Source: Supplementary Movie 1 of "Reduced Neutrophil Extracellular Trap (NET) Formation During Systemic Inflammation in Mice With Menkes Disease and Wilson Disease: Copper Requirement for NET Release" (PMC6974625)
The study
The authors use intravital microscopy of the liver in living, anaesthetised mice to ask how copper imbalance affects the release of neutrophil extracellular traps (NETs: extracellular DNA carrying neutrophil proteins such as elastase) during LPS-induced systemic inflammation. They use mouse models of Menkes disease (Atp7a mutants) and Wilson disease (Atp7b mutants).

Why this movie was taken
It shows livers of Menkes mice (ms/−, mosaic Atp7a mutant males, given copper injections early in life to survive) and their unmutated controls (ctr-7a), 24 h after LPS injection. Spinning-disk confocal. Blue: neutrophils (anti-Ly6G). Violet: neutrophil elastase. Red: platelets (anti-CD49b). Green: autofluorescent hepatocytes; the dark channels between them are sinusoids. No DNA dye is listed for this movie. It opens with a title card; the order of the genotypes is not known from the caption, so rely on labels in the frames. Frame interval is not stated. Scale bar 50 µm.

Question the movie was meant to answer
How do neutrophils, elastase deposits, platelets and the appearance of the liver tissue compare between endotoxemic Menkes mice and their controls?

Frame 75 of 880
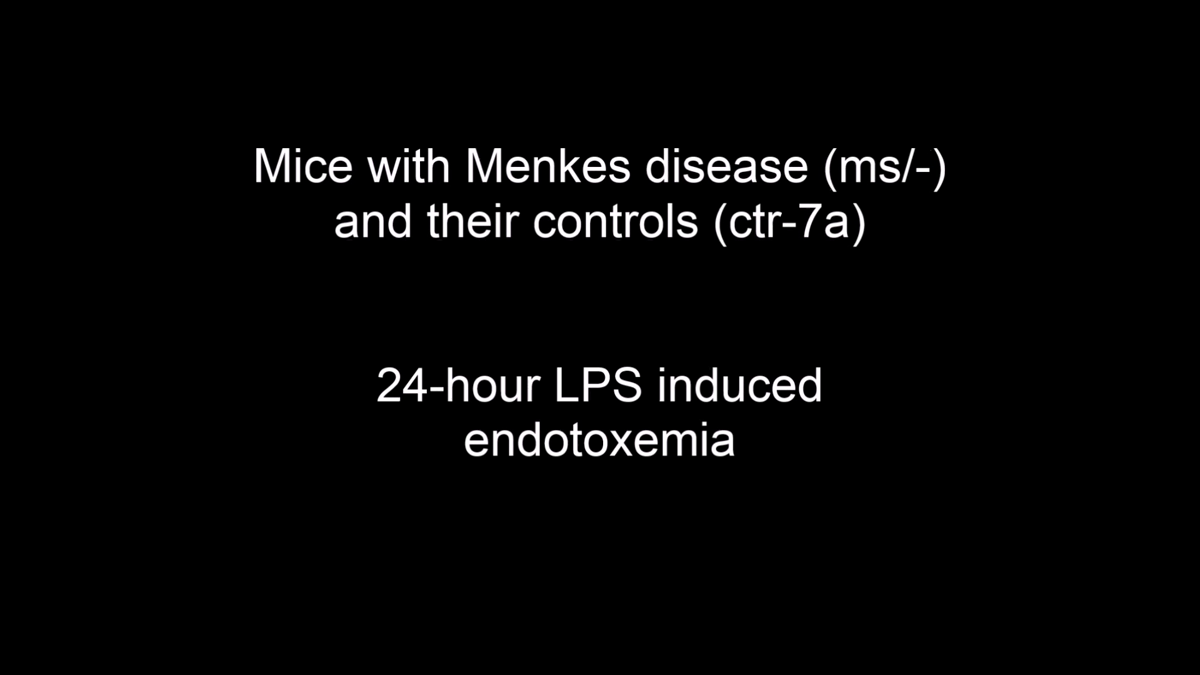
The system is the liver microcirculation of a living mouse in late endotoxemia. Plates of hepatocytes, visible by their autofluorescence, border sinusoids, narrow capillaries where blood slows and Kupffer cells and endothelium sense bacterial products. From other work, LPS makes neutrophils lodge in these vessels, largely through CD44 binding to endothelial hyaluronan, and activated platelets adhere to them and promote NET release. NETs trap microbes, but the elastase and histones they leave on the vessel wall can obstruct flow and injure nearby hepatocytes.

Copper is the variable. ATP7A exports copper from gut cells into blood and loads copper enzymes in the secretory pathway, so its loss starves many tissues of copper; hepatocytes rely mainly on ATP7B for export. The ms/− males survived through early copper injections, which may only partly correct this. The comparison asks whether disturbed copper handling alters neutrophil recruitment, elastase deposition, platelet accumulation or tissue integrity. Without a DNA dye, elastase outside Ly6G-positive cells can suggest NETs but cannot prove them.

The title card places both genotypes 24 h after LPS, when recruitment should be well established, so the movie probably samples an ongoing state rather than its onset. No tissue is visible yet, so neither liver's condition can be judged.

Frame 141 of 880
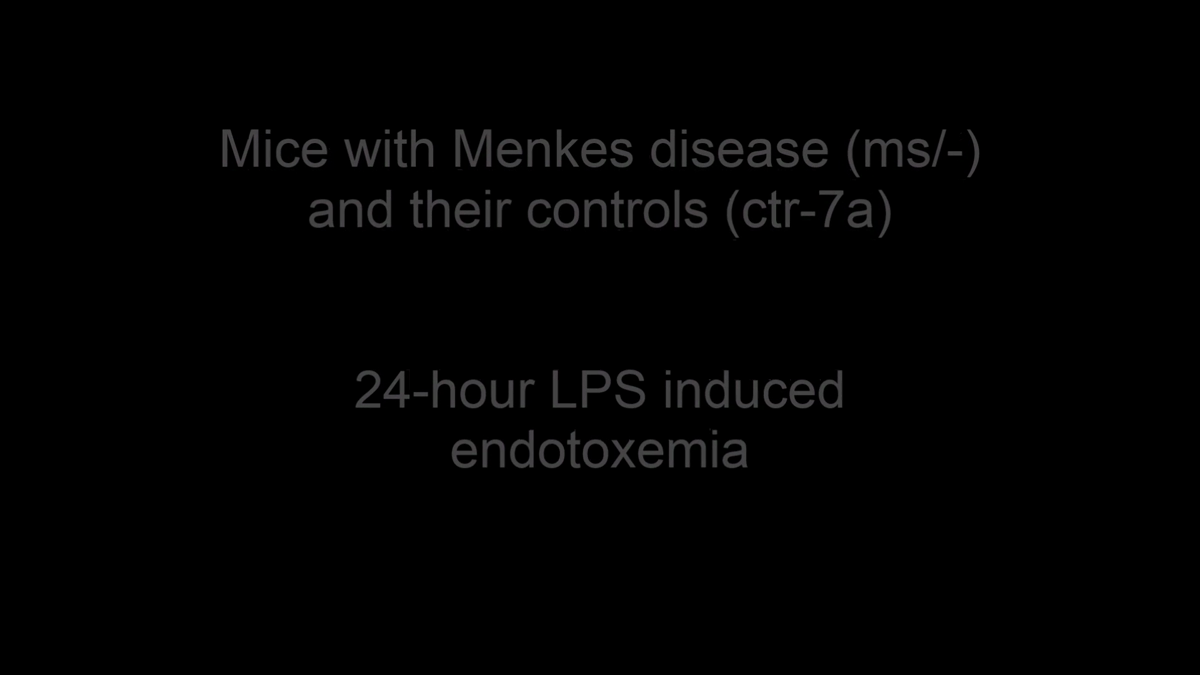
No liver tissue has appeared yet: the title card only fades, so this interval says nothing about how neutrophils, platelets or hepatocytes behave in either genotype, and the earlier reading stands untested.

When the sinusoids come into view, the useful distinction will be between elastase lying on Ly6G-positive neutrophils and elastase spread along the vessel wall beyond them. In related liver work the elastase antibody is injected into the blood (PMC4389265); if that holds here, it should largely miss granules inside intact neutrophils. The first pattern would then mean enzyme on the cell surface, in a leaky cell or in material lying against it. The second would fit NET release, though degranulation or dying neutrophils could also leave it. Because both livers are sampled 24 h after LPS, a difference between them could reflect how much elastase was deposited or how well it was cleared since, and a single late time point cannot easily separate the two.

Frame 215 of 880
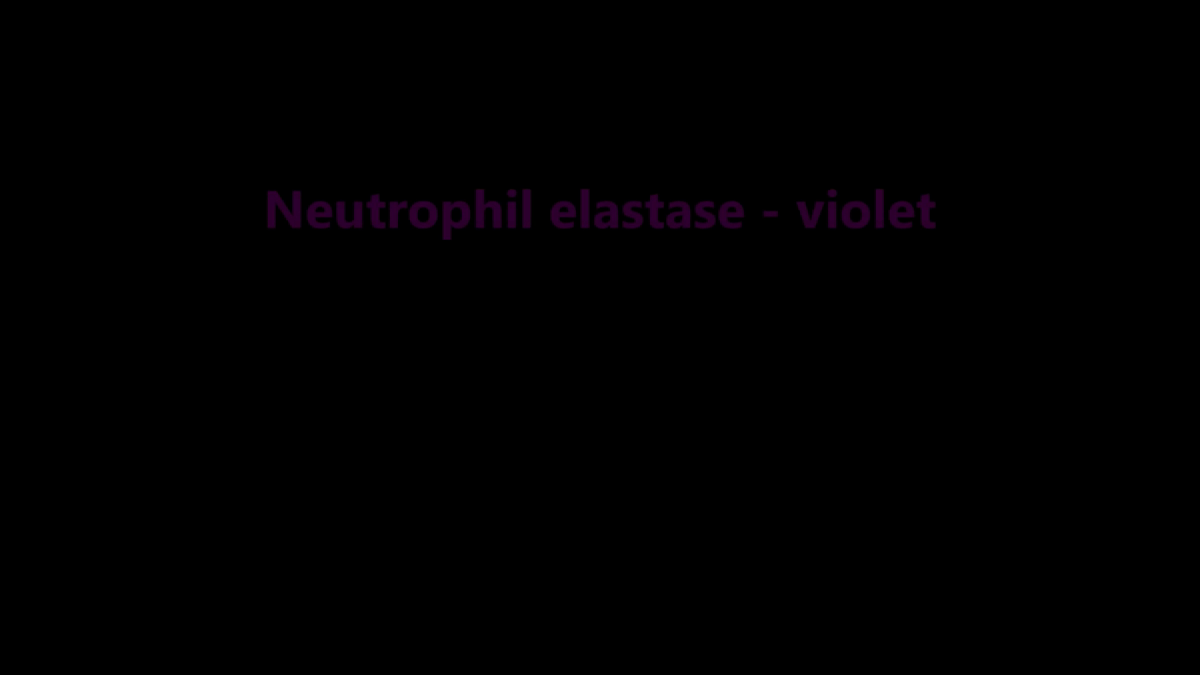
The movie still shows no liver, only a caption naming neutrophil elastase as one of the markers, so neither genotype's response can be judged yet.

Elastase is a serine protease stored in neutrophil azurophilic granules. From other work, during NET formation it can move to the nucleus and help loosen chromatin by cutting histones, then leaves the cell bound to the DNA. In infected mouse livers, DNA-bound elastase stays active because it is shielded from plasma inhibitors, and NETs are anchored to the sinusoid wall partly through von Willebrand factor (PMC4389265). DNase given 4 h into that infection left no DNA visible at 24 h, yet about half the elastase signal remained on the vessel wall. Wall-bound elastase at a late time can therefore be a remnant whose DNA is already gone, so its presence would not show that an intact NET is still there.

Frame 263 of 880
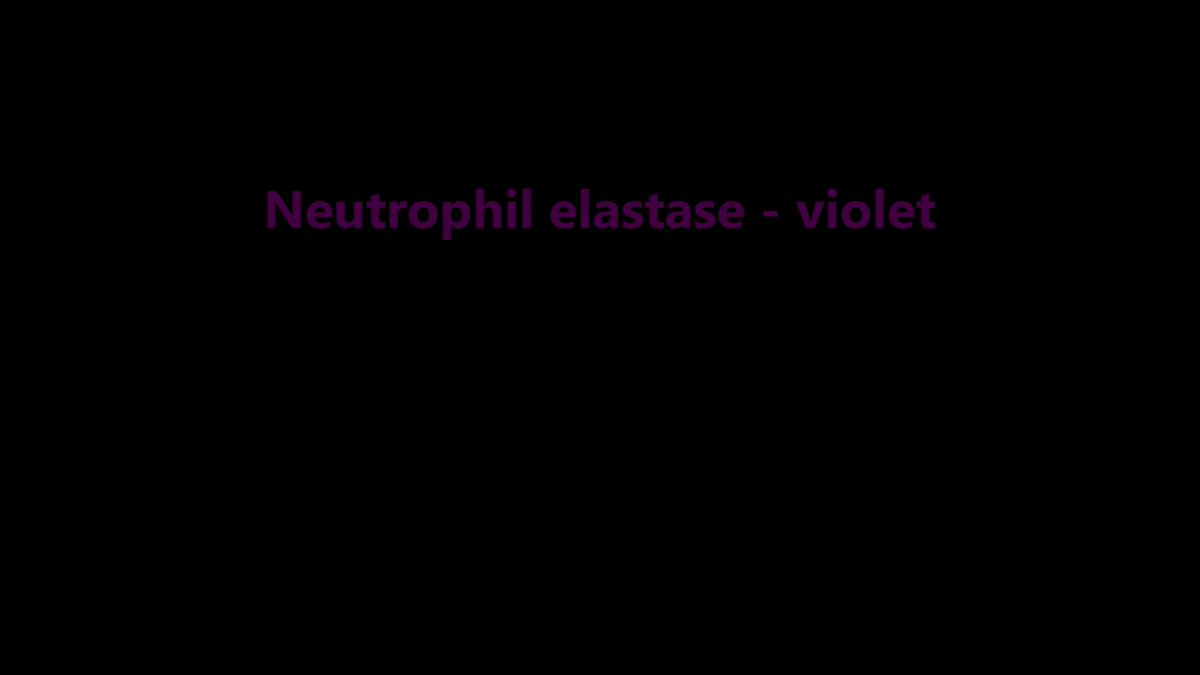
The liver is still out of view: the elastase caption only brightens and fades, so this interval carries no evidence about neutrophils, platelets or hepatocytes in either genotype, and the earlier readings stand untested.

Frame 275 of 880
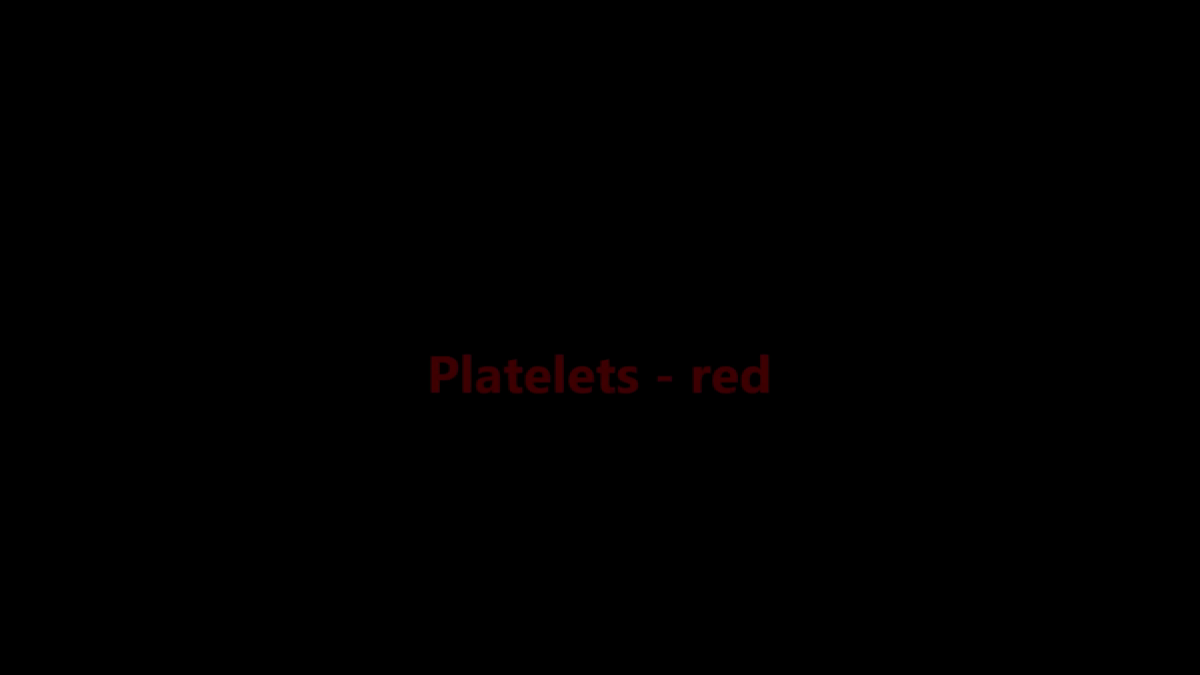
The movie still shows no liver, only a caption introducing platelets as the next marked population, so neither genotype's platelet response can be judged yet.

From other work, LPS-activated platelets bind neutrophils lodged in sinusoids, partly through P-selectin and integrins, and push them toward NET release. NET DNA and histones in turn capture and activate more platelets and promote thrombin generation and clotting. Platelets lying beside elastase deposits would therefore fit either role, helping to trigger release or being caught afterwards, and a single time point 24 h after LPS may not show which came first.

The marker, CD49b, is the α2 chain of a collagen-binding integrin. It is also carried by NK cells and some T cells, which are common in liver sinusoids, so size will matter: small specks or irregular clumps would suggest platelets, whereas rounded, cell-sized signal could be a lymphocyte.

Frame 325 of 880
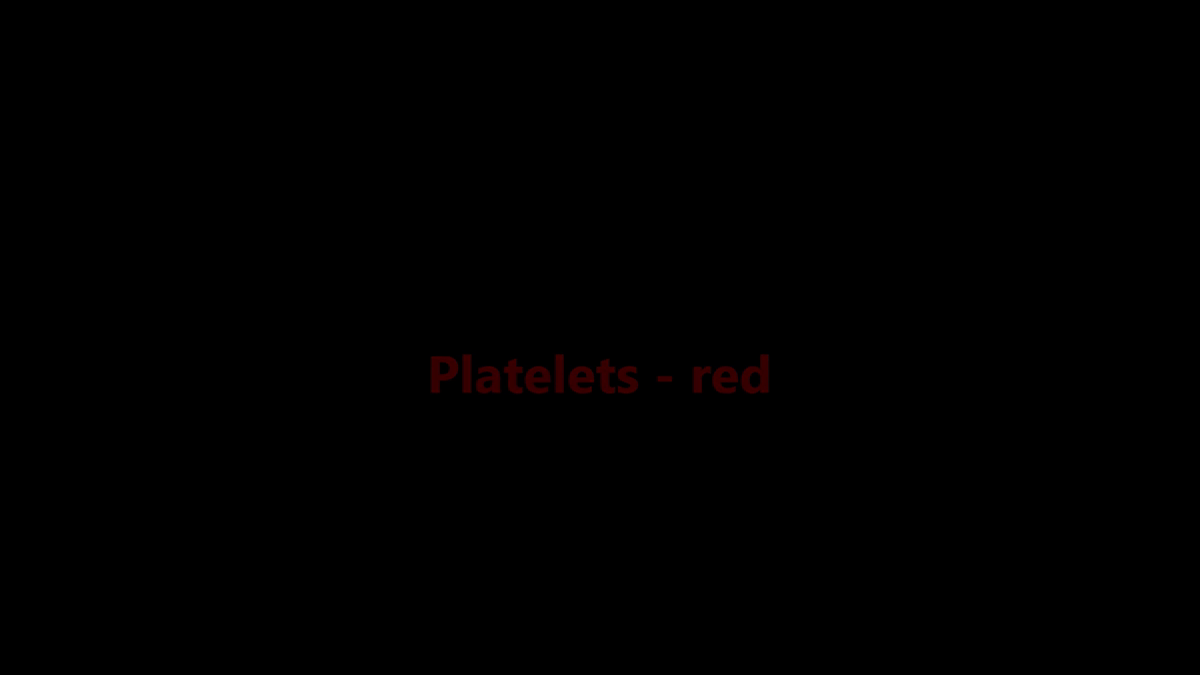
The liver has still not come into view: the platelet caption brightens and fades, so this interval carries no evidence about platelets, neutrophils or hepatocytes in either genotype, and the earlier readings of how platelets might relate to elastase deposits stand untested.

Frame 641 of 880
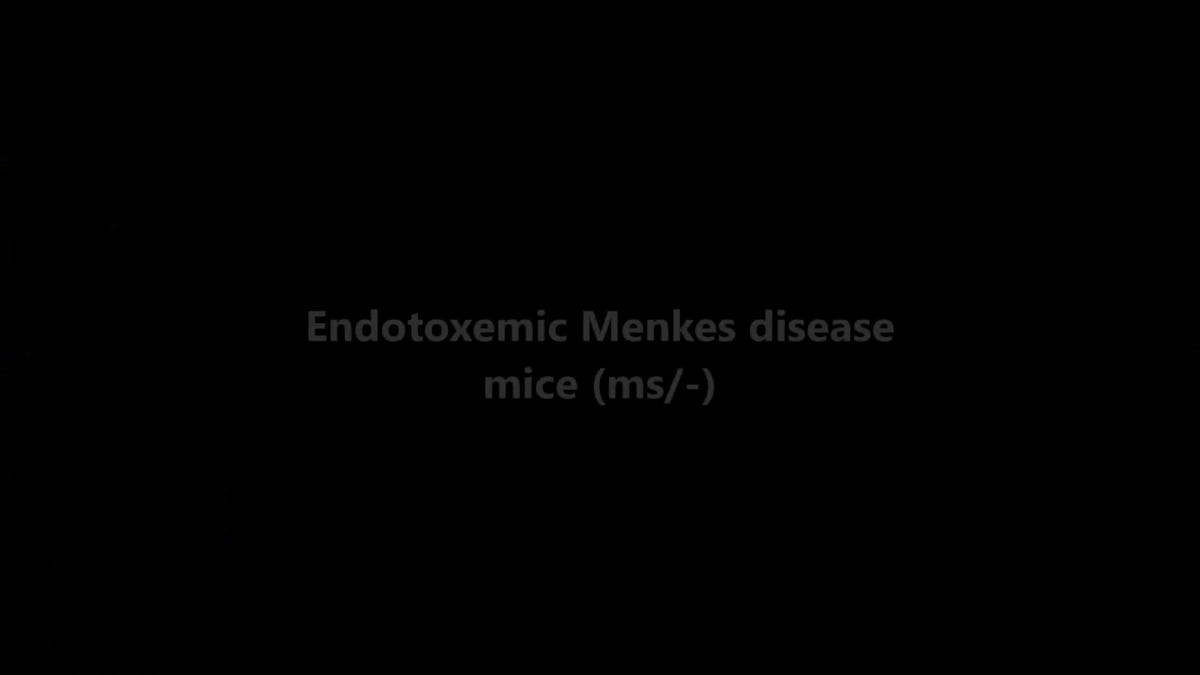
The control liver (ctr-7a) comes first and is heavily inflamed 24 h after LPS: about 60 neutrophils lie in a field of roughly 0.29 mm², singly and in clusters. Many elastase traces line the sinusoids as thin beaded strands, the longest about 25 µm. About four in five lie more than 10 µm from any neutrophil, so much of the enzyme has been left behind on the vessel wall, as expected of NET remnants, although no DNA is stained.

The elastase stays where it is while some neutrophils move. About half of the neutrophils hold position throughout, a few crawl more than 10 µm, and others come and go with no clear net change. The traces keep their places but grow fainter, probably from bleaching or focus rather than clearance, since other signals fade too.

Platelets form specks and coarse patches, and are several times commoner beside elastase than at nearby sites, though some colour overlap is possible. On one side of the field, where neutrophils and platelet patches gather, hepatocyte plates look irregular and about a third of the area is nearly black. Poor perfusion or injury could explain this, but so could imaging depth. The caption now names Menkes mice (ms/−) as next.

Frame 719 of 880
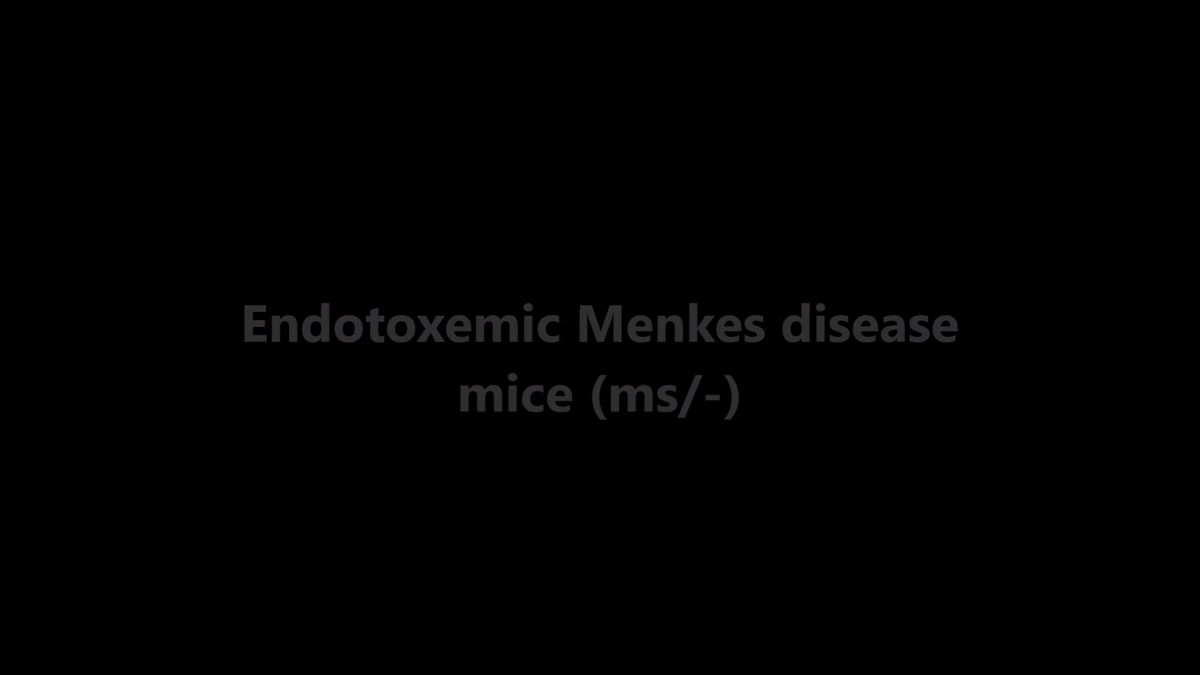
The Menkes liver is still out of view: its caption only brightens and fades, so this interval adds no evidence about its neutrophils, elastase, platelets or hepatocytes. The crowded, elastase-lined control liver is the standard it will be read against.

The genotype limits what the coming tissue can show. Atp7a lies on the X chromosome and these males have a single copy, so despite the allele's name, "mosaic", all their cells should carry the mutation, including neutrophils, endothelium and hepatocytes. Any difference from the control could therefore arise in the neutrophil itself, in the vessel wall or from body-wide copper shortage; in related work, liver copper stayed below normal in these mutants even after copper injections (PMC9570402). Hepatocyte autofluorescence will help judge tissue state. It comes largely from metabolic cofactors and stored pigments, so dim patches or broken plates could suggest injury or poor perfusion, although altered metabolism or imaging depth could also dim it.

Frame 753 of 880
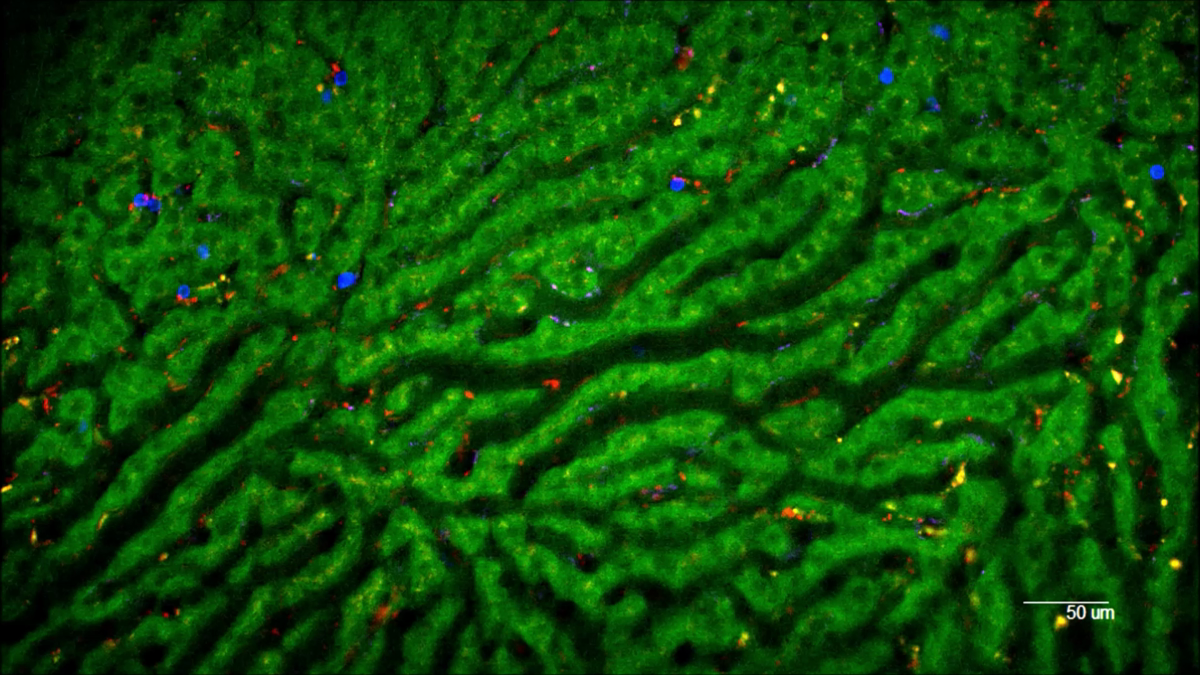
The Menkes liver, 24 h after LPS, holds far fewer neutrophils than the control and carries much less elastase on its vessel walls. About 11 Ly6G-positive cells are scattered, singly or in pairs, against about 60 in a control field of the same size, and elastase covers roughly a fifth of the area. Elastase per neutrophil present is therefore similar, which points first to weaker recruitment or supply rather than less release by each cell; copper deficiency is known to cause neutropenia in patients (PMC7495772). That inference is cautious, because display settings may differ between the clips and nearly all the traces lie more than 10 µm from any neutrophil, so their source cells may be gone.

The elastase forms short, thin, beaded traces along sinusoid edges, which fits NET remnants anchored to endothelium, though degranulation could also leave them. Platelets appear as small specks and short clumps, some touching neutrophils; their total is close to the control's at its start. Spots equally bright in the hepatocyte channel are probably autofluorescent pigment, and there are many more of them than in the control.

Hepatocyte plates are brighter and more regular than in the control, and many sinusoids are open, so this field shows no gross tissue breakdown.

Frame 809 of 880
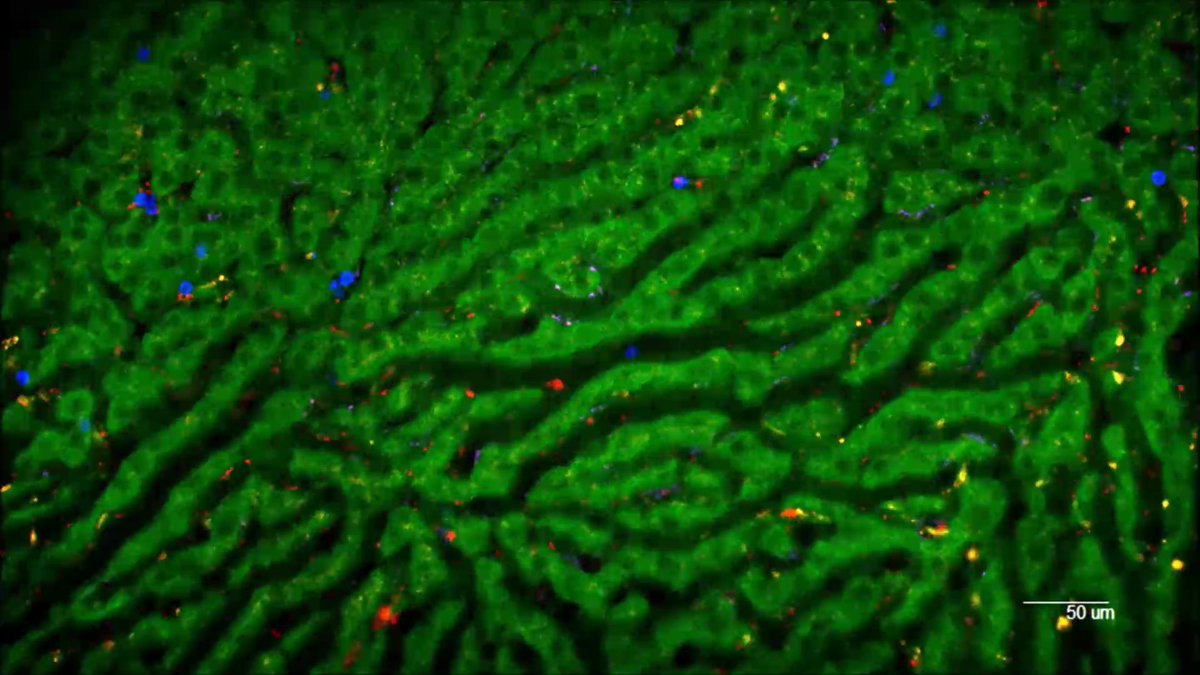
The Menkes liver keeps its elastase fixed while its neutrophils and platelets partly turn over. The beaded elastase traces along the sinusoid walls hold their place and shape throughout, even beside open channels, so they are anchored rather than drifting in blood. The control's traces were just as fixed. That strengthens the NET-remnant reading, though without DNA staining, elastase bound directly to endothelium remains possible.

Most neutrophils stay lodged, some with platelets against them. One detaches or leaves the focal plane early on, and later others appear, including one at the field's edge. A faint neutrophil in a wide sinusoid sharpens and creeps about 5 µm along the vessel, far too slowly to be carried by blood, so it is probably crawling on the wall. No new elastase trail is evident around these cells, suggesting that much of the deposit predates this recording.

Many platelet specks and short streaks change from frame to frame, as expected for platelets carried by flow, while a few clumps persist at sinusoid edges. Perfusion therefore seems to continue, and hepatocyte plates stay continuous; their slight overall dimming is not evidence of injury.

